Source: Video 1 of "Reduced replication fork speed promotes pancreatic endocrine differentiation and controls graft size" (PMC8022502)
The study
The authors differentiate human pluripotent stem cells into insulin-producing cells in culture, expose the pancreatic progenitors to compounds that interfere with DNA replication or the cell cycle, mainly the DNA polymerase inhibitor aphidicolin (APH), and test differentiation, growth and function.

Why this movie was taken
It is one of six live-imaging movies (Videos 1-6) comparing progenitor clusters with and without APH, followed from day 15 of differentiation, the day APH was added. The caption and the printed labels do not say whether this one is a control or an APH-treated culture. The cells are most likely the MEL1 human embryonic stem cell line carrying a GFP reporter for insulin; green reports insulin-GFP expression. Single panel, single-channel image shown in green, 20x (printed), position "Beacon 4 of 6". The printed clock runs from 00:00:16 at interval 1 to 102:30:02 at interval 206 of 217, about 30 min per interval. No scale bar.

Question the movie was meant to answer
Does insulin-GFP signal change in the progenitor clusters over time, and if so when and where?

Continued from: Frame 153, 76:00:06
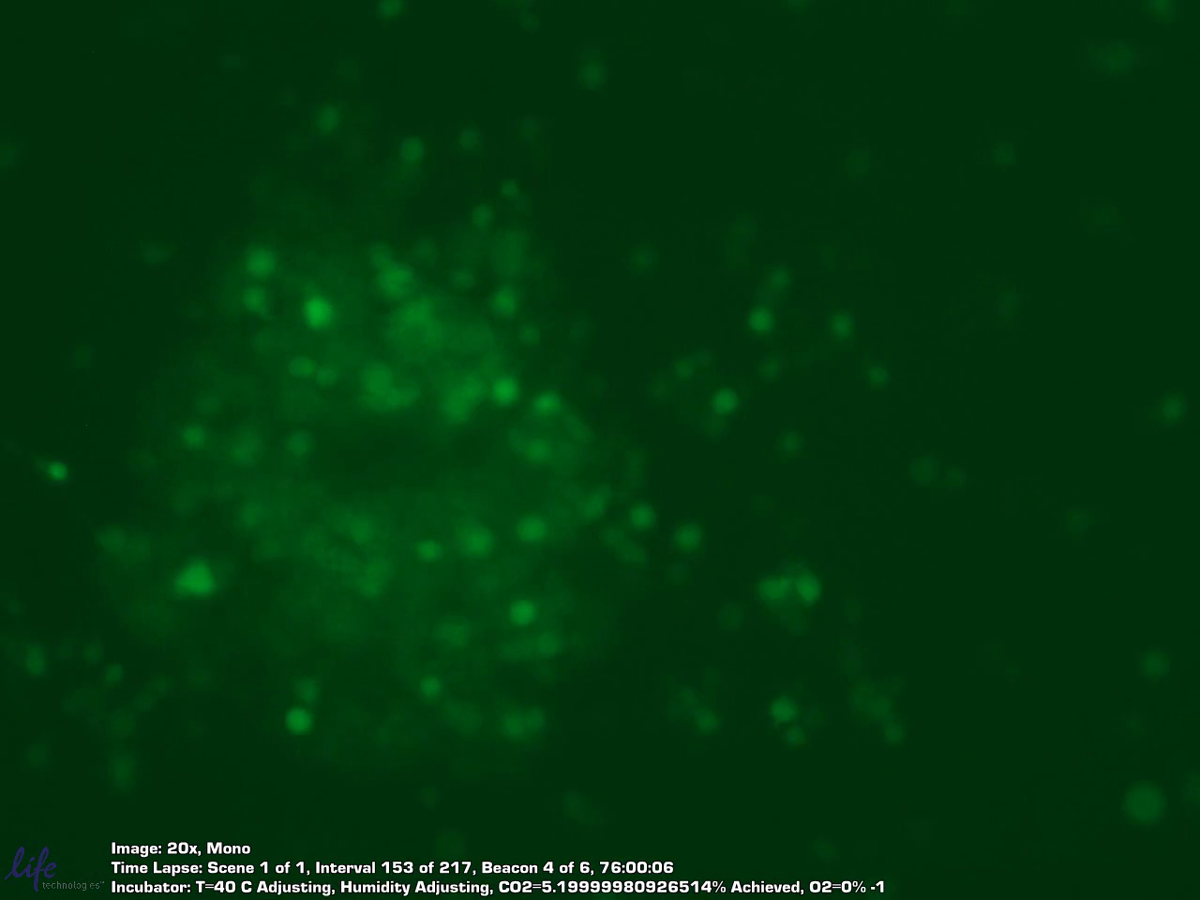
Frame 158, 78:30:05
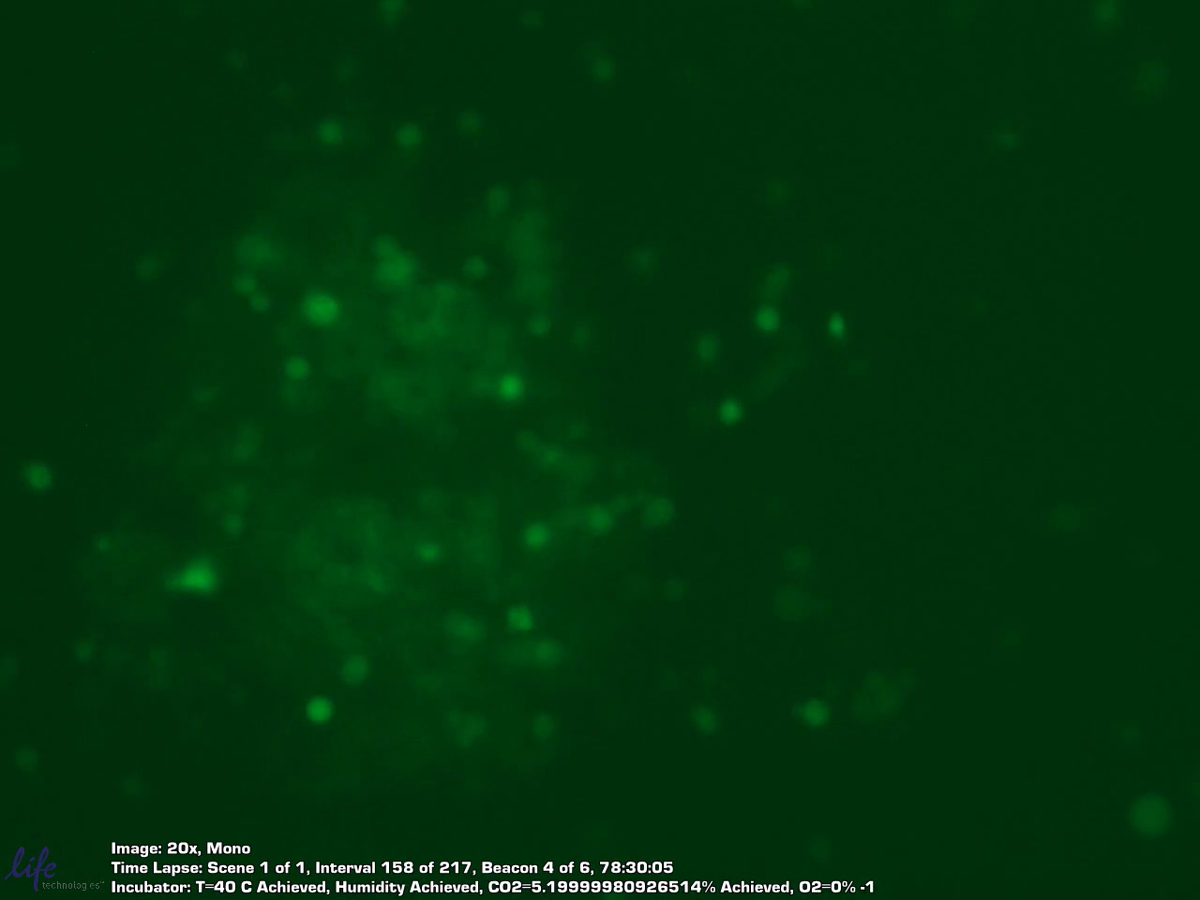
The insulin-GFP tissue loses more than a quarter of its signal without visibly contracting. Its diffuse glow weakens in both halves, and the dim middle zone extends toward one flank as positive cells there fade. GFP usually persists for many hours, so shutting off the insulin promoter is unlikely to dim so many cells in 2.5 h. Loss of focus would spread the light but keep its total, and several cells stay sharp and bright, so leakage from dying cells or detachment is likelier. Beyond that flank, the bright pair collapses to one body at 77 h and is gone by 77.5 h, leaving only faint blurs nearby at the end; the pair may have detached or died.

Exchange at the edges goes both ways. The newcomer does not join: it backs away about a cell width and rounds up. The nearby wedge extends a tapered process outward. Below, a weakly positive cell leaves the lowest bright cell, elongates with a fine process leading into the tissue, and travels about two cell widths before rounding, probably by active migration. New insulin-GFP commitment is not evident.

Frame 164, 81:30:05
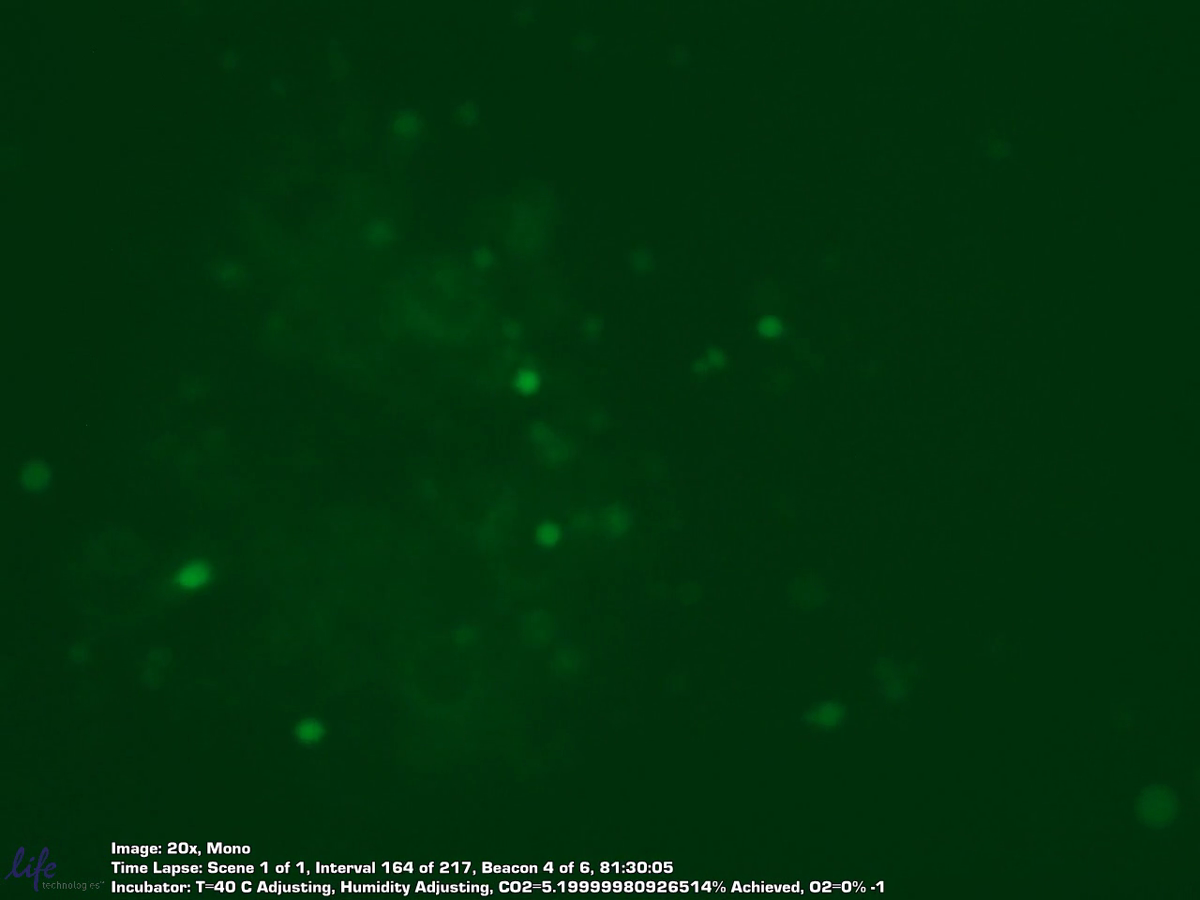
The tissue is losing insulin-GFP cells faster, and many can be seen going one at a time, as the field's total signal halves in three hours. The weak cell that had migrated into the tissue and rounded is gone by 79 h, within half an hour. The brightest cell in the upper part is intact at 79.5 h and gone at 80 h; a cell just below it disappears by 80.5 h, and another on the lower flank fades over the last hour. Outside, one positive cell is lost by 79.5 h and a second, still bright at 80 h, by 80.5 h. Loss within half an hour is too fast for promoter shutdown and GFP turnover, so membrane rupture with GFP leakage, or detachment, is probable. In other cells, perforation of the membrane is the main reason GFP is lost at death (PMC6100089).

The remaining diffuse glow develops dark, rounded gaps, probably spaces opening between positive cells, though cells lifting out of focus can also look like hollow rings.

Survivors become more compact: the wedge withdraws its process into an oval, and two cells along one flank round up. One outlying body ends as two small, unequal ones, which could be fragmentation or division. The lowest bright cell moves outward. Without a death marker, neither death nor any drug effect can be established.

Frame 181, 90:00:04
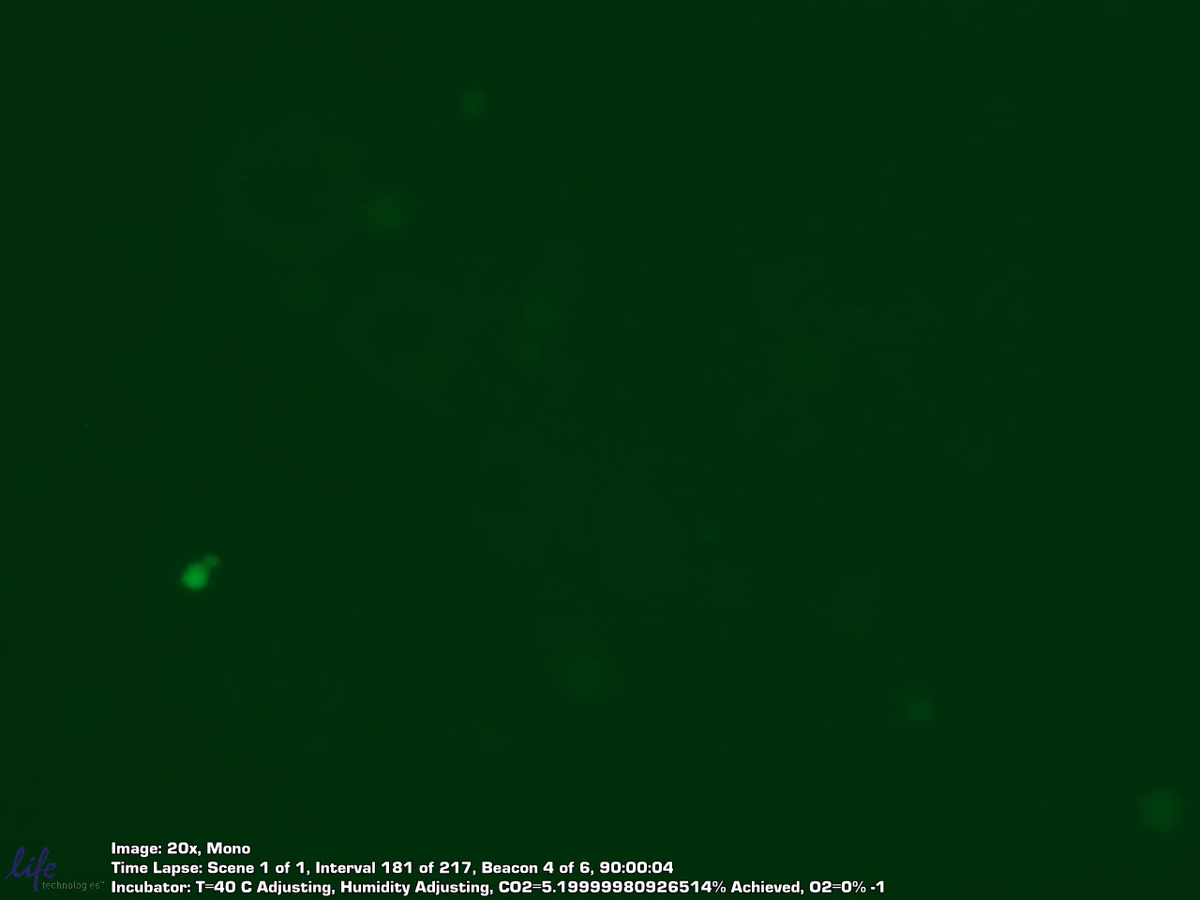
The insulin-GFP population collapses almost completely, most likely because its cells die or detach rather than return to a progenitor state. The central cell swells abruptly at about 82 h, nearly doubles its area by 86 h while keeping most of its GFP, then loses about four-fifths of it by 86.5 h. The lowest bright cell broadens by 82.5 h, has lost half its GFP at 83 h and nearly all by 83.5 h. The cell on the lower flank keeps its GFP, broadens a little at 86.5–87 h and is gone by 87.5 h. Swelling before sudden loss suggests failing volume control, then membrane rupture and GFP leakage; in other cells swelling activates the rupture protein NINJ1 (PMC10657445). These cells may share one route and differ in how long they stay swollen.

The diffuse glow breaks into hollow rings four to five cell widths across, whose centres darken to background. They could be remaining positive cells bordering widening spaces, or cells lifting out of focus.

One sharp, bright survivor argues against lost illumination or focus alone. By 88.5 h it extends a small bud, which is a distinct attached body by 90 h, probably a bleb or fragment; division seems less likely. The two small bodies I noted outside look like one cell by 84.5 h, weakening both fragmentation and division there. The cause, whether drug, culture stress or imaging damage, remains unknown.

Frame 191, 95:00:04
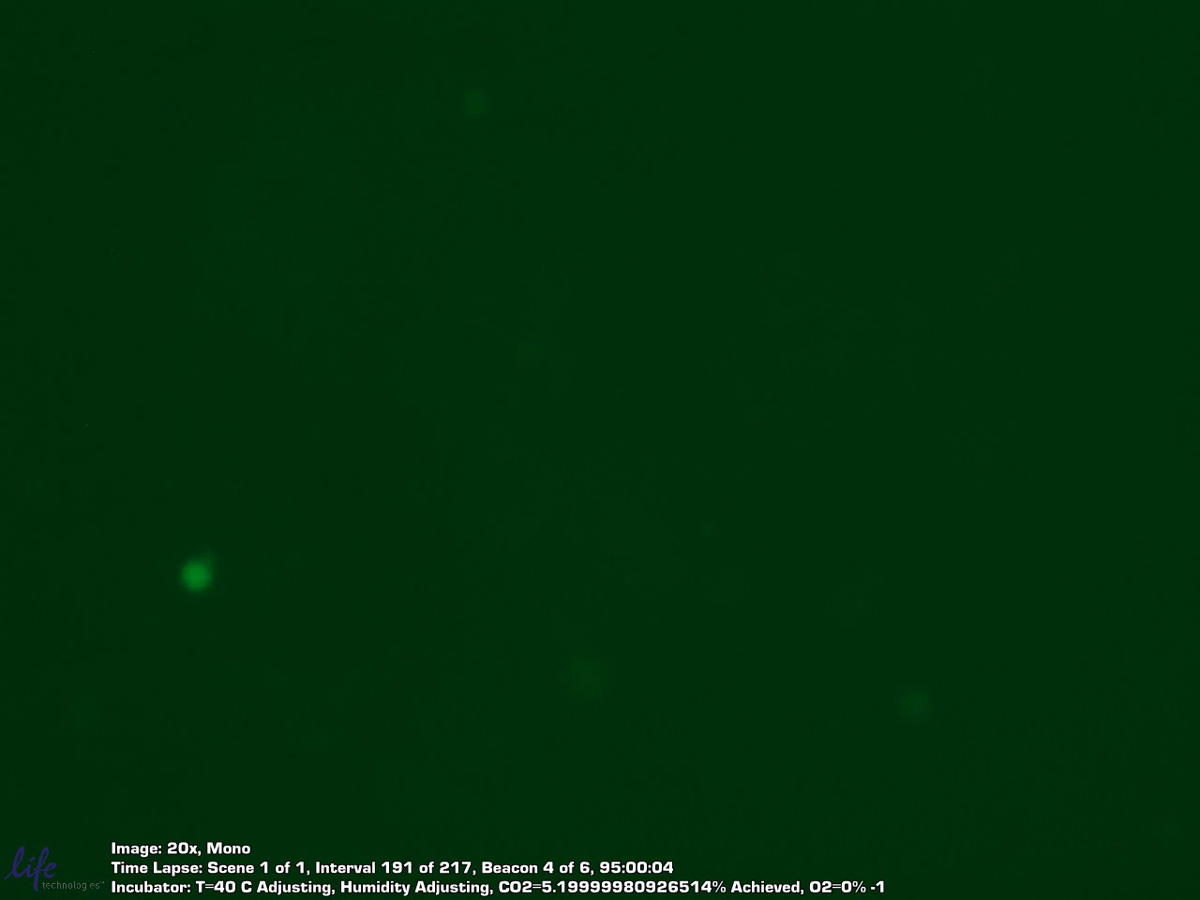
The collapse is nearly complete, and the few insulin-GFP cells left are being lost with no visible replacement. A weak body in the upper part is lost by 91 h, and one far out on the lower side is faint at 91 h and gone by 91.5 h. A few others hold position but stay dim and blurred, either because they keep little GFP or because they lie out of focus. Their immobility contrasts with the earlier migration and suggests inert or dying cells.

The bright survivor keeps its small bud, but the bud dims gradually and is barely visible by 95 h. The bud never grows into a comparable cell, which further favours a bleb or fragment over division; it may be leaking GFP, being resorbed or leaving focus. The main body broadens gradually from about 93 h and looks rounder and dimmer at 95 h, while its total GFP hardly changes. This fits the start of the swelling seen before earlier losses, with the membrane still holding GFP, but slight defocus would look the same.

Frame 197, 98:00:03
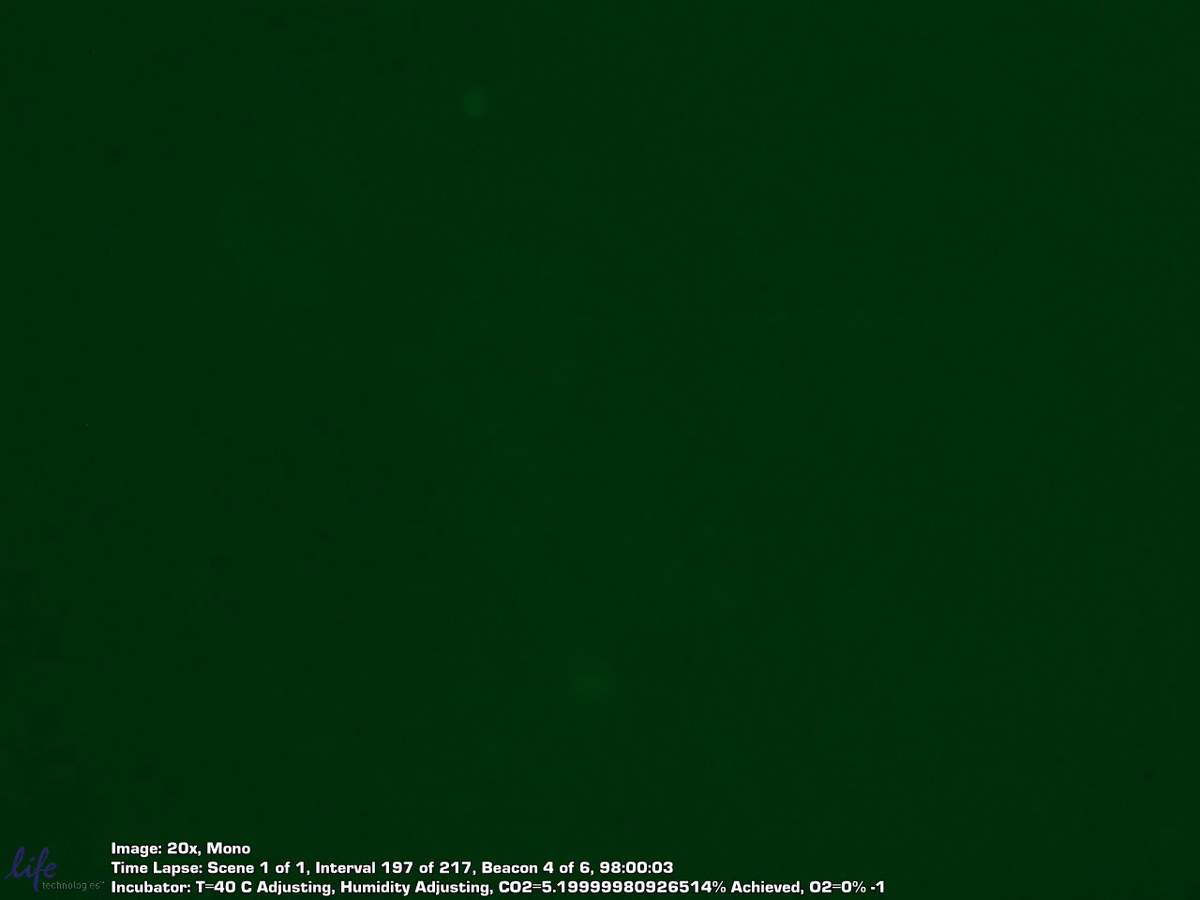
The last strong insulin-GFP cell dies, most likely by abrupt membrane rupture. It is still bright at 95.5 h and has lost about 95% of its signal by 96 h, far faster than promoter shutdown and GFP turnover would allow. A very faint smudge may remain in its place afterwards, which would favour a leaking cell leaving a remnant over detachment of the whole cell. The broadening I flagged at 95 h continues slightly up to the loss with total GFP unchanged, so this cell too probably swells before it ruptures, for a shorter time than the central cell did.

A second, weaker body on the lower side holds steady until 96.5 h and is gone by 97 h, while a faint upper body and a tiny spot fade more gradually. Two dim bodies stay visible and immobile, so illumination has not failed; they could be dying cells or debris still holding GFP. No new insulin-GFP cell appears. The label prints 40 °C and has repeatedly marked it "Achieved", so heat stress is plausible, though the printed value need not be the culture's own temperature.

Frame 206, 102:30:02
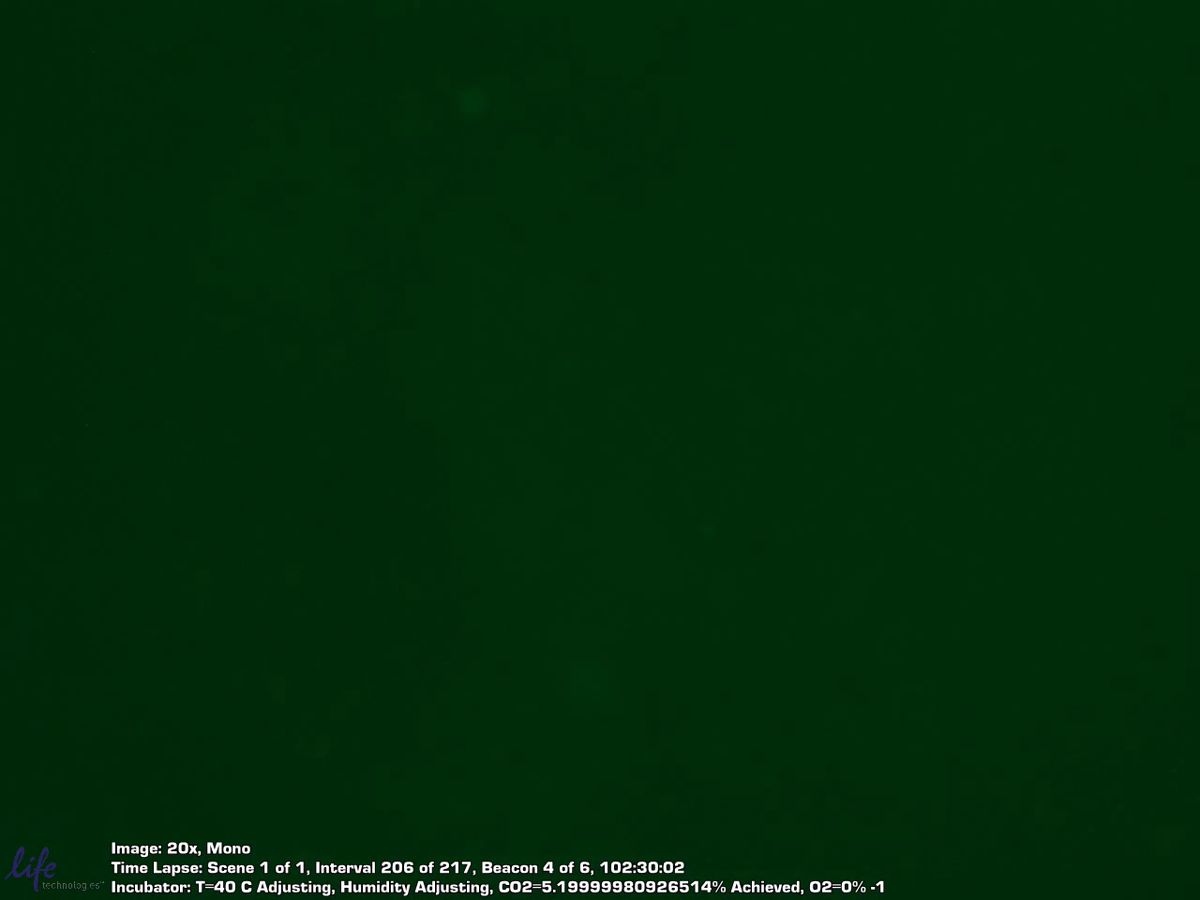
The insulin-GFP population does not recover: more than six hours after the last strong cell was lost, no cell-sized body has clearly switched on the reporter. The two remnants stay in place without processes or shape changes typical of the earlier migrating cells. They age differently. The upper one stays compact and nearly constant, so it probably keeps its GFP in a closed or condensed body, though autofluorescence of dead material would look similar. The lower one spreads into a dimmer halo by 99 h and then holds, which fits slow leakage or swelling, or a small focus shift.

A few specks much smaller than cells become faintly visible, probably debris revealed as the background varies; the blocky patches around them are compression and not tissue. The silence is consistent with death of the endocrine cells, and perhaps of their progenitors too, but unlabelled progenitors could survive unseen. Neither the cause nor any aphidicolin effect can be judged from this culture alone.

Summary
Human stem-cell-derived pancreatic progenitors are known to become endocrine asynchronously; here insulin-GFP reveals only cells that have activated the insulin promoter, leaving the rest unseen. At the start only scattered cells are positive. More appear from about 15 h and many more at 27–28 h, although a focus shift at 27–27.5 h reveals some of these, and the tissue holding them has narrowed by 31 h. By 49 h it has defined, taut borders, and by 66 h it has drawn into a rounded, densely positive aggregate, probably through contraction and adhesion, with stretched outlying cells pulled in or left behind; endocrine progenitors also self-aggregate in other cultures (PMC13163220). Contraction stalls by about 70 h. From about 72 h the edges loosen, some cells migrate, and total insulin-GFP falls steadily, to about half its peak by 78 h. From about 79 h many cells can be seen vanishing individually, often within half an hour and sometimes after swelling; the last strong one is lost between 95.5 and 96 h. By 102.5 h only faint remnants remain. Death with GFP leakage, or detachment, explains this better than loss of insulin expression, but no marker proves it.

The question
Yes, insulin-GFP changes, and the movie shows when and where clearly, but it only partly shows why. Signal rises from scattered cells (00:00:16) to a populated tissue (49 h) and a dense aggregate (66 h), mainly within the condensing tissue, with weaker isolated cells outside. Total signal across the field grows about 2.5-fold between 31.5 and 66 h, levelling off from about 60 h, so GFP is probably made and not only concentrated by compaction; newly committed cells still cannot be counted. It falls from about 72 h, to a quarter of its peak by 81.5 h, and is nearly gone by 90 h and essentially absent at 102.5 h. The fall probably reflects cell loss. All six companion positions, filmed together, also rise and then lose nearly all their signal, three of them (positions 1–3) some 6–10 h later than this one, so collapse is not peculiar to this culture. Because the treatments are not stated, this movie says nothing about aphidicolin.

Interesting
1. The tissue condenses as insulin-GFP rises. Contraction could promote endocrine maturation, or endocrine cells could drive clustering. I am confident of the condensation and fairly confident that total GFP rises with it, not of any causal link. Test with a nuclear label and 3D imaging to count positive cells, then inhibit myosin II with blebbistatin.

2. The aggregate loosens just as its total signal starts to fall, at about 72 h. Failing adhesion could deprive cells of survival signals, or early injury could cause both. The two begin too close together to order, and the cause is a guess. Test by imaging E-cadherin with a caspase reporter, and by adding a ROCK inhibitor when loosening begins.

3. Four followed cells broaden while keeping most of their GFP and then lose most of it within half an hour to an hour: the central cell after about 4.5 h (82–86.5 h), others after an hour or two. A shared swelling-then-rupture route is possible; my confidence is moderate, because focus affects apparent size. Test with propidium iodide, annexin V and death-pathway inhibitors, with unimaged and 37 °C controls, since the label repeatedly prints 40 °C as achieved and every position on the run collapses.

